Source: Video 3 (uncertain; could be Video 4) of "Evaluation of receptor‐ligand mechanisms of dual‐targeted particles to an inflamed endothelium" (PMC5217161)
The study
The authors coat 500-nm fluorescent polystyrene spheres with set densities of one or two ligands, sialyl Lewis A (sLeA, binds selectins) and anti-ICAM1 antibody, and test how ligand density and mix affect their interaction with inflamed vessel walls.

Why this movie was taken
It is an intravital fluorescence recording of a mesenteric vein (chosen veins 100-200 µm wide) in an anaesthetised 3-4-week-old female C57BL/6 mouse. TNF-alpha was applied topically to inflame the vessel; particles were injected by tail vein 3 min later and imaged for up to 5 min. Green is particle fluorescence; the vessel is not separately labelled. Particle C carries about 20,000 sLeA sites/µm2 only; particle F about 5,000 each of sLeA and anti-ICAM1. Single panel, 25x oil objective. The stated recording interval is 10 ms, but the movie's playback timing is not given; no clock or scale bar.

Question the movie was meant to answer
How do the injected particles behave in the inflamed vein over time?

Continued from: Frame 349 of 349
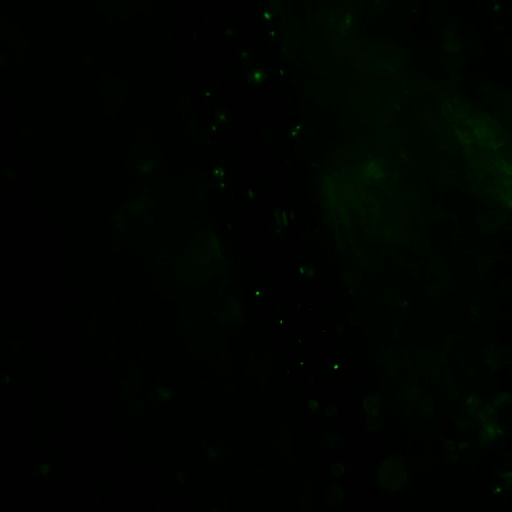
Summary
The TNF-alpha-treated endothelium acts as the capture surface, and ligand-coated spheres imitate leukocytes. Selectin bonds probably slow or stop spheres against flow, with ICAM1 adding grip only if this is particle F. Times are frame numbers, since playback timing is unknown.

Particles already fill the vein at frame 68. By 77 most rearrange from image to image, so they are passing, while a few hold or creep. Rolling in one shared direction is clear by 90, and one held sphere rolls off its site after 101. A row of captured particles gathers on one margin by 121. Opposite it, particles advance in unequal steps through 129-156, as expected if bonds break and re-form independently on each. From 156 adhesion is mostly durable, with one row member stepping and then stopping. On the opposite margin, one roller joins a held particle at about 246 and another joins that pair at about 288. This last one creeps on, passes the pair at 338 and is lost by 342, while the trio across the vein stays fixed. Held particles rise from about ten to about twenty by 130 and then stay near that number, while passing ones fall from 50-60 per image at 120-156 to about 11 at the end.

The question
The movie largely answers it. Most injected particles pass through the inflamed vein. A minority stop, and a few roll slowly, stop or let go. Many of those bound by 156 stay to 349. Frames 129-145, 226-246 and 276-342 give the best evidence of rolling, arrest and release. All followable slow motion runs one way, so downstream is well supported. The drop in passing particles holds while bound ones remain visible, so delivery probably falls; adhesion does not.

In the paper's shorter movie taken by file order to be the control-IgG one, about 60 spots per image cross the lumen and almost none stays in place for ten images, so the holding seen here probably needs the ligand, though that is one vein with faster-looking flow. The movie cannot separate particle C from F. The other files are numbered 1-3, 5 and 6, which leaves 4, particle F, if file and video numbers match. Behaviour does not decide it: on platelets under flow, sLeA-only microbubbles both rolled and stuck, and adding an antibody raised firm arrest (PMC5668440). Without a clock or scale there is no adhesion rate or rolling speed.

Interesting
1. Neighbouring particles on one stretch of wall hold, roll or let go independently (156-192, 300-342). This could reflect chance bond failure, patchy selectin or uneven coating. I am fairly confident of the behaviour, not the cause. Test by timed single-particle tracking with P-selectin or ICAM1 blockade and receptor labelling.

2. Captures recur beside bound particles (121, 146, 246, 288). Receptor-rich patches, gentler local flow or adherent leukocytes and platelets could create favourable sites. Confidence is moderate to low, because many neighbours leave at once and the last of these captures was reversible. Test by mapping arrests against chance, with P-selectin, junction, leukocyte and platelet labels.

3. Bound number levels off by about 130, while passing particles are still near their peak, so supply alone does not set the plateau. Accessible receptors, shear, or poor movement of 500-nm spheres out of the red-cell core (PMC8059934) might. Later, falling supply probably also limits new captures. Confidence is moderate, because focus varies. Test by measuring wall shear and circulating particle number, then varying particle size and TNF-alpha exposure.

